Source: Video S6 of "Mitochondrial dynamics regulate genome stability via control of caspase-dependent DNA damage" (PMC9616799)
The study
The authors ask how mitochondrial fusion, fission and dysfunction relate to sub-lethal apoptotic signalling and DNA damage in cultured cells, including where the pro-apoptotic protein BAX sits.

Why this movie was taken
BAX moves between the cytosol and mitochondria. Mouse embryonic fibroblasts lacking both mitofusins (Mfn1/2-/-), so defective in mitochondrial fusion, stably express GFP-BAX (green, the only channel). Fluorescence loss in photobleaching is used: one image per second, with bleaching after 5 frames in a letterbox region covering about a third of the cell area (405 and 488 nm at full power, about 14 s), then imaging continues. Live cells at 37°C, Zeiss LSM880 with Airyscan detector, 40x objective. One panel; no clock printed; scale bar length not stated. The last frame holds image data only in a strip at the top.

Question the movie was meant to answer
After bleaching, where in the cell does GFP-BAX signal remain, and how does it change over time?

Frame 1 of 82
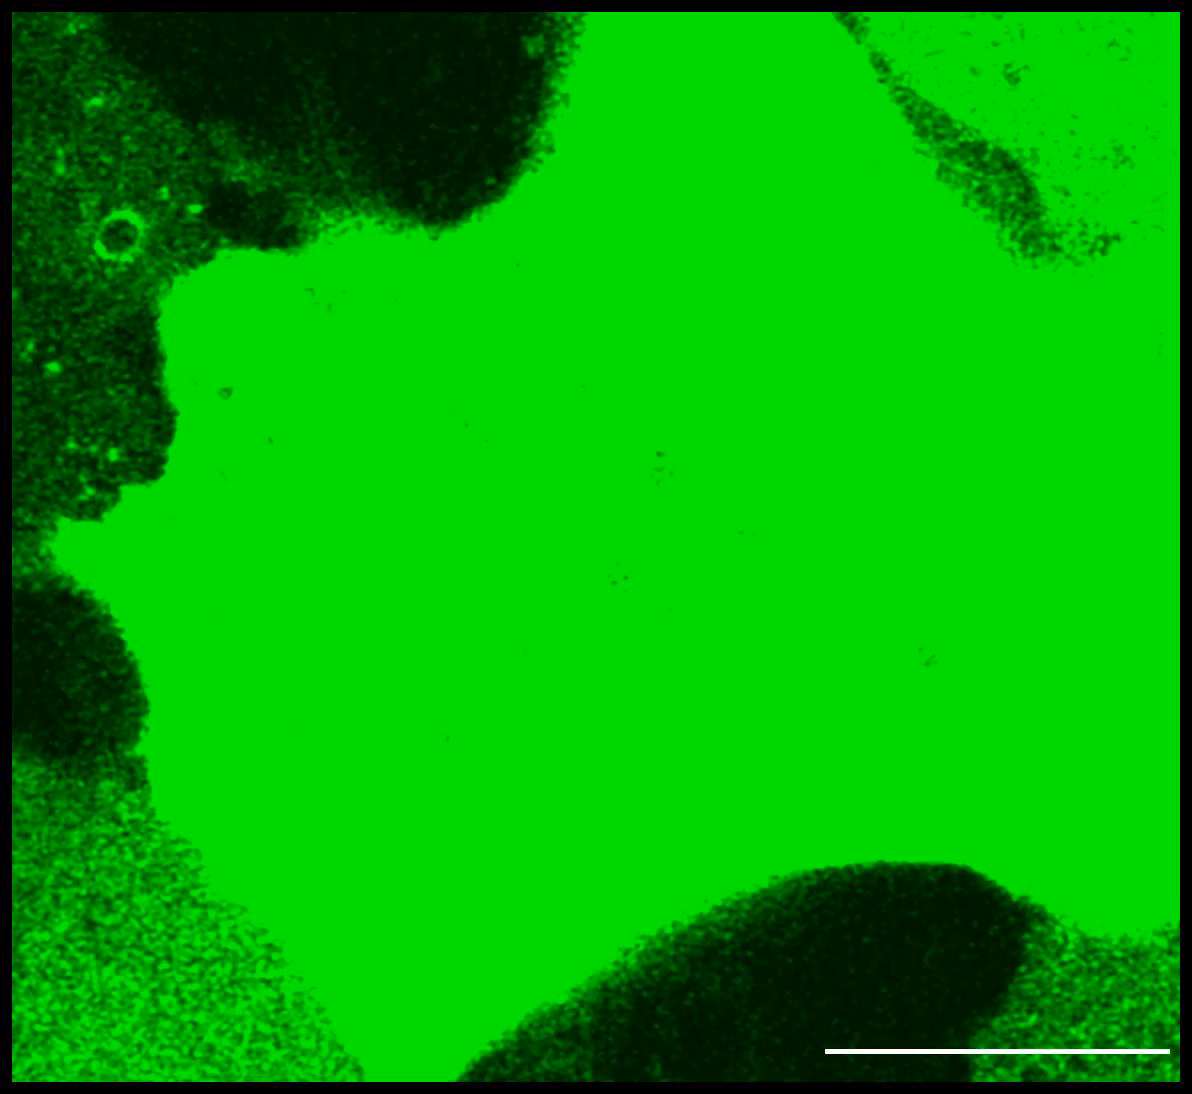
These fibroblasts lack both mitofusins, so their mitochondria cannot fuse their outer membranes and, as known from other work (PMC5381910), exist mostly as short, separate fragments. They stably express GFP-BAX, a pro-apoptotic protein that can permeabilise the mitochondrial outer membrane once activated and oligomerised. In healthy cells, BAX shuttles: it binds mitochondria and is returned to the cytosol, partly through BCL-XL in some studies, and the balance sets how much sits on the organelle.

The experiment will probe that balance. Bleaching about a third of the cell destroys fluorescence there; freely diffusing BAX should move into the bleached region and be lost, whereas BAX held on mitochondria outside it should stay bright.

The cell is still unbleached, and GFP-BAX fills the large central cell so strongly that the signal is clipped, in the detector or the display. This hides any mitochondrial pool, so uniform signal here cannot be read as purely cytosolic BAX. One neighbour is nearly as bright, while the others carry clearly less GFP-BAX, probably reflecting uneven expression; dark areas are probably cell-free gaps. One dim neighbour shows small puncta and a ring of GFP-BAX around a dark centre; these may be BAX-bearing mitochondria, with the ring perhaps a swollen one, but without a mitochondrial marker a vesicle is equally possible. The central cell is well spread, with no blebbing or shrinkage suggesting overt apoptosis.

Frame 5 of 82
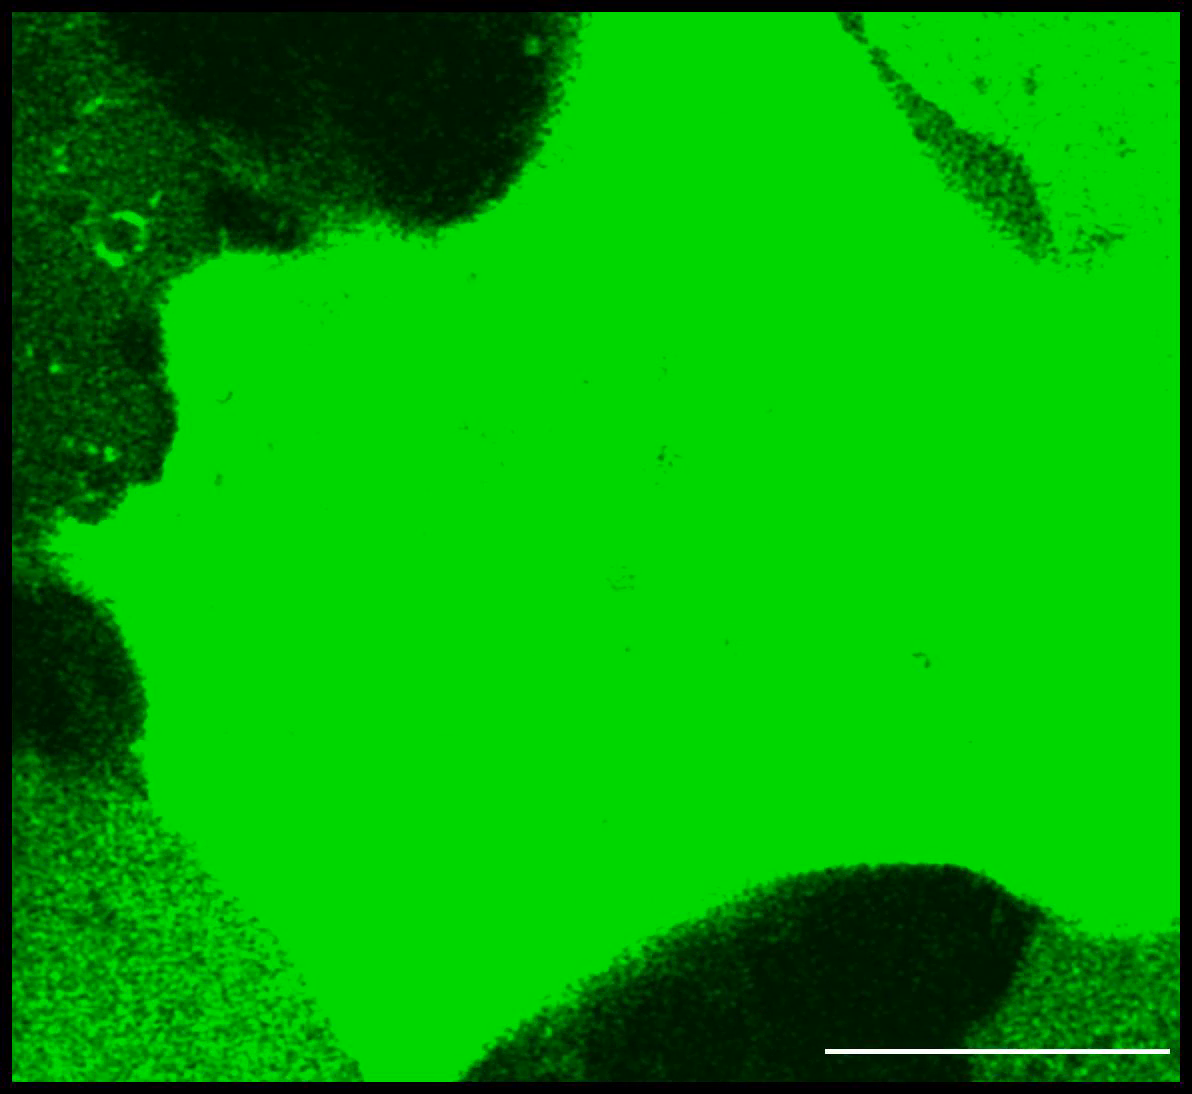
The cells hold nearly steady over these last four or so seconds before bleaching, so this is the baseline. GFP-BAX in the less bright neighbours, which are not saturated, dips by only about 3–5%, so the imaging light alone is bleaching little. The central cell stays saturated, so BAX exchange between cytosol and mitochondria, or a modest loss of signal, could go unseen there.

In the dim neighbour, the BAX ring and several puncta persist from second to second with only slight jostling, which makes them real structures rather than detector noise. They could be BAX-bearing mitochondria or vesicles, and nothing here separates the two. Within the central cell, a few tiny darker spots recur at nearly the same places; they are probably organelles that exclude GFP-BAX, such as vesicles, just large enough to pull the local signal below saturation. The cell edges stay put, still without blebbing or shrinkage.

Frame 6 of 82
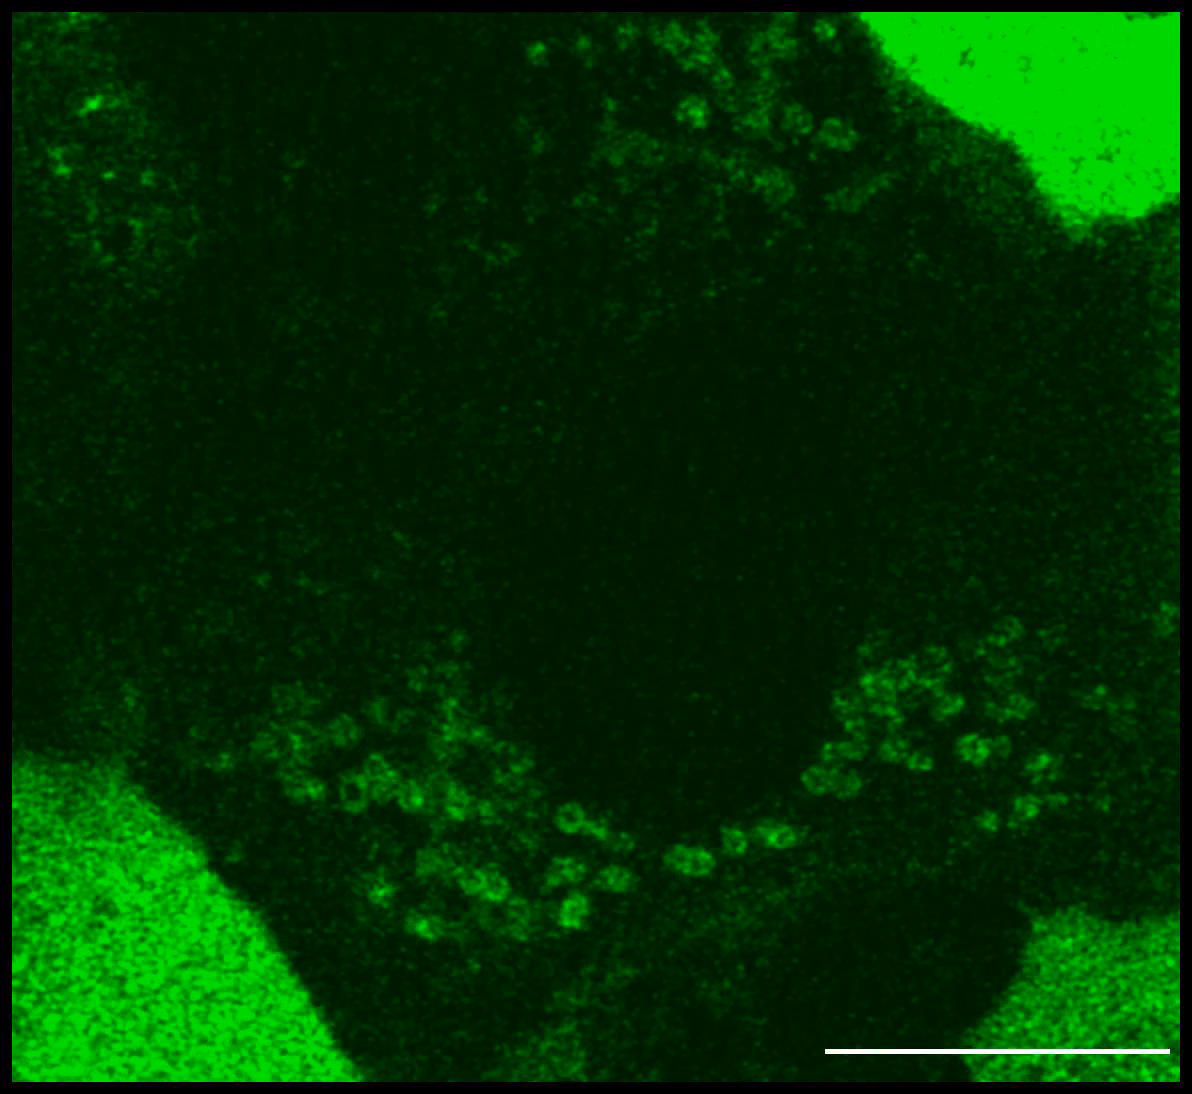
During the bleach of about 14 s, the central cell lost almost all its diffuse GFP-BAX, even far from the probable bleached band across its middle. Cytosolic BAX must therefore move freely enough to pass through the band and be destroyed there. The other neighbours stay bright, so this is not a general drop in detection.

The loss unmasks a second BAX pool: clusters of small, separate rings and spots above and below the cell centre, the lower ones curving around a dark area that is probably the nucleus. Their shape fits BAX on the outer membranes of short, rounded mitochondria, as expected without mitofusins, though no marker confirms it. This BAX exchanges too slowly to have been emptied with the cytosol; retention alone does not show that it is activated or oligomerised.

The dim neighbour was caught by the bleach too. It lost roughly 70% of its diffuse GFP-BAX, and nearly all of it in the part level with the band, where its puncta vanished. Its large ring, near the edge of the band, has faded, while puncta farther away persist and now stand out against the emptied cytosol.

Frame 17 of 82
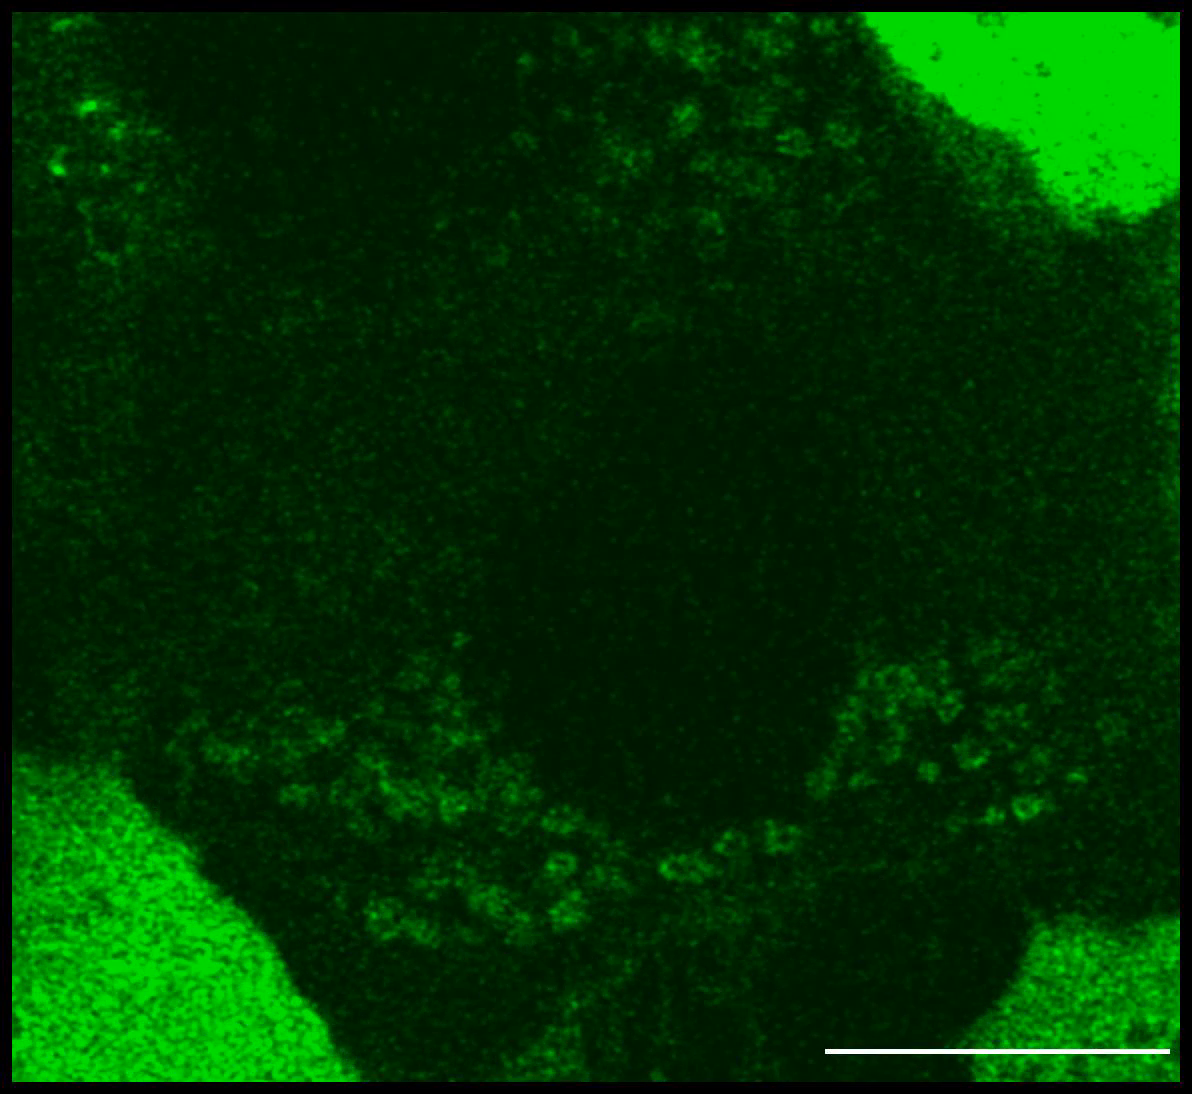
Over these roughly 11 s, the ring-bearing organelles, probably mitochondria, lose about a third of the GFP-BAX that stood above the cytosol but keep enough to remain distinct. The clusters on both sides of the cell centre dim gradually, while the faint haze in the surrounding cytoplasm roughly doubles. That pairing fits BAX leaving the organelles for the cytosol, with bleached BAX taking its place, so at least part of this pool is exchanging rather than locked in place. The visible organelles probably do not supply all of the haze: total GFP-BAX in the visible part of the cell rises, and the haze is brightest where the cell runs out of view, so unbleached cytosol from beyond the field, or from above and below the focal plane, is probably mixing in. The neighbours outside the bleach stay steady, arguing against bleaching by the imaging light, though rings drifting out of focus could add to the loss.

The probable nucleus becomes a clearer dark area as the haze grows around it, suggesting that GFP-BAX enters it more slowly than it spreads through the cytosol.

The organelles jostle but remain small and separate. In the dim neighbour, bright puncta persist without comparable fading; they may hold BAX more tightly or be vesicles. A faint ring persists there too, so the loss of its rings was not complete.

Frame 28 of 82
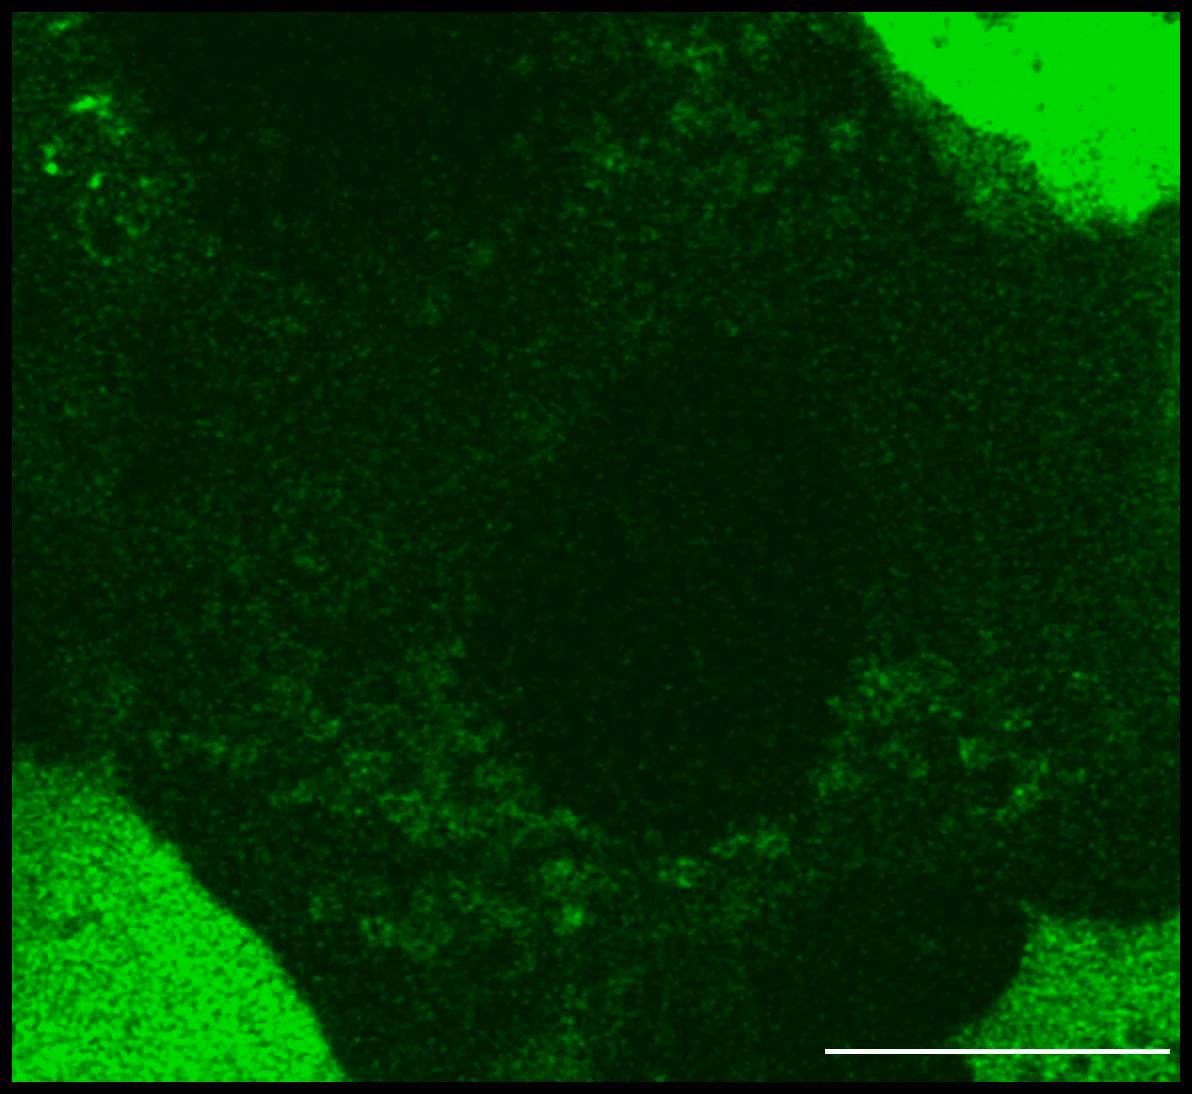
GFP-BAX keeps leaving the ring-bearing organelles, probably mitochondria, so the gap between organelle and cytosol narrows by roughly another quarter to a third over these 11 s or so. Rings fade in all the clusters but remain recognisable, while the cytosolic haze rises only a little. This supports exchange over tens of seconds, much slower than diffusion through the cytosol. Bleached BAX probably takes the vacated places, though that is invisible here. The fading runs smoothly through the interval, as expected for steady exchange; small second-to-second differences in sharpness are within the flicker from movement and focus.

The probable nucleus now shows as a nearly complete dark oval within the haze, holding only about a tenth of the cytosolic signal. GFP-BAX, at roughly 48 kDa, would be expected to pass nuclear pores slowly, so a bleached nucleus should refill late.

In the dim neighbour, bright puncta shift but persist and the large ring stands out again, so its earlier faintness was probably partly focus. The organelles in the bleached cell stay small and separate.

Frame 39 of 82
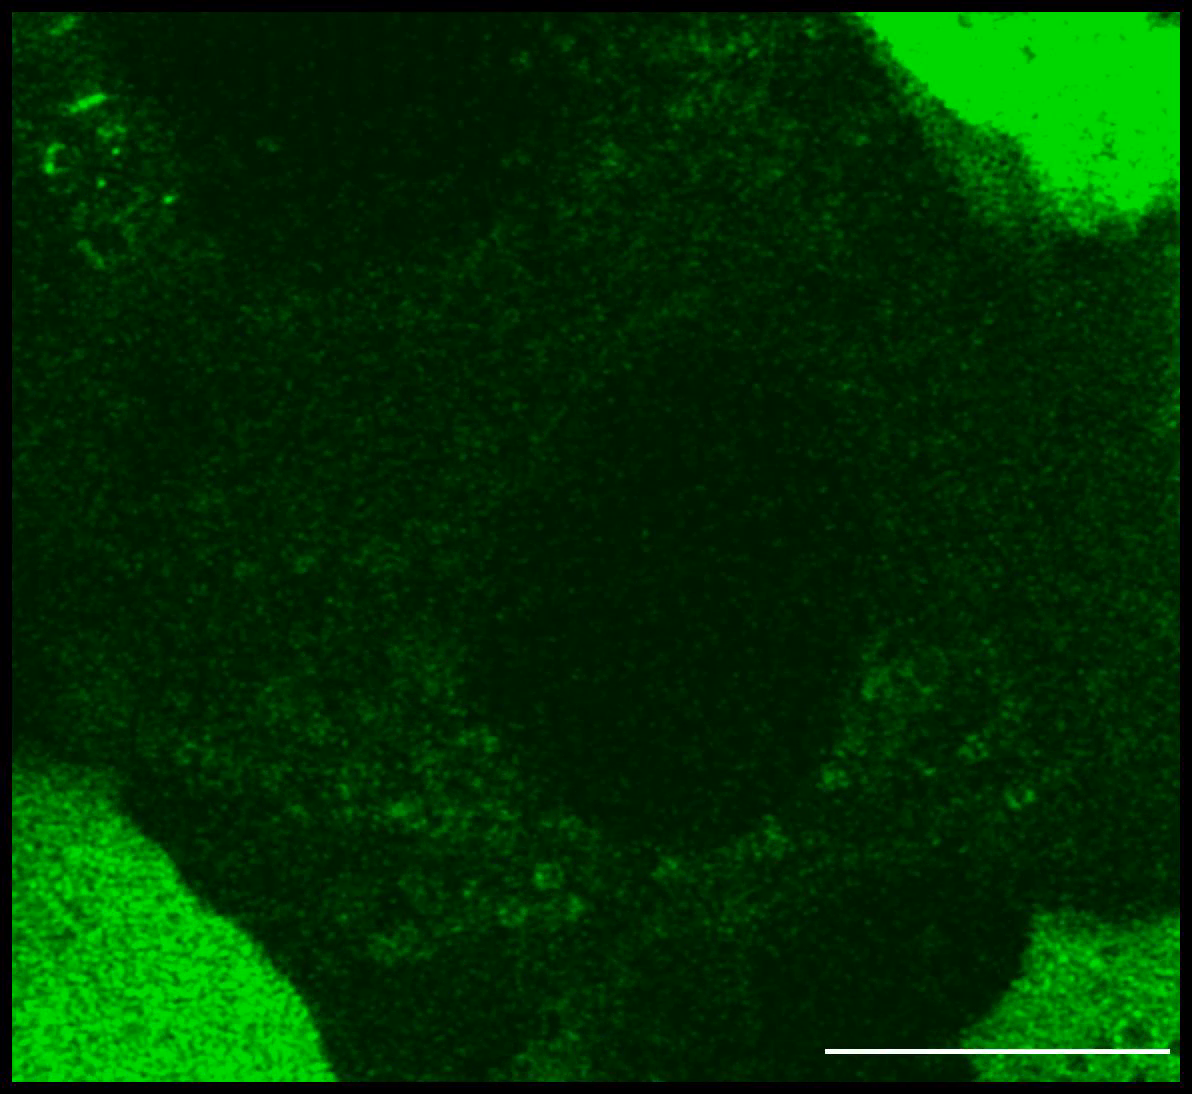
The ring-bearing organelles, probably mitochondria, are still losing GFP-BAX, with their excess over the cytosol falling by roughly 15–30% over these 11 s or so. The cluster above the nucleus now nearly merges with the cytosolic haze, while a few organelles below it remain distinct small rings. The upper cluster carried less BAX from the start of this fading and is losing it at a similar proportional rate, so it need not be releasing BAX faster.

The haze barely rises, perhaps because the released BAX is spread thinly through a large cytosol. Because bleaching has ended, the remaining rings need not be locked in place: bleached and fluorescent BAX could be mixing toward a steady state in which organelles still hold more than the cytosol. No clear rings have emerged in the probable bleached band. The nucleus is still dark but has begun to gain GFP-BAX, reaching about a fifth of the cytosolic level, as expected for slow passage through nuclear pores.

In the dim neighbour, one bright spot now looks curved and the large ring is seen only as a short fragment. The curved form fits BAX on an organelle's surface, with turning or focus probably altering the view.

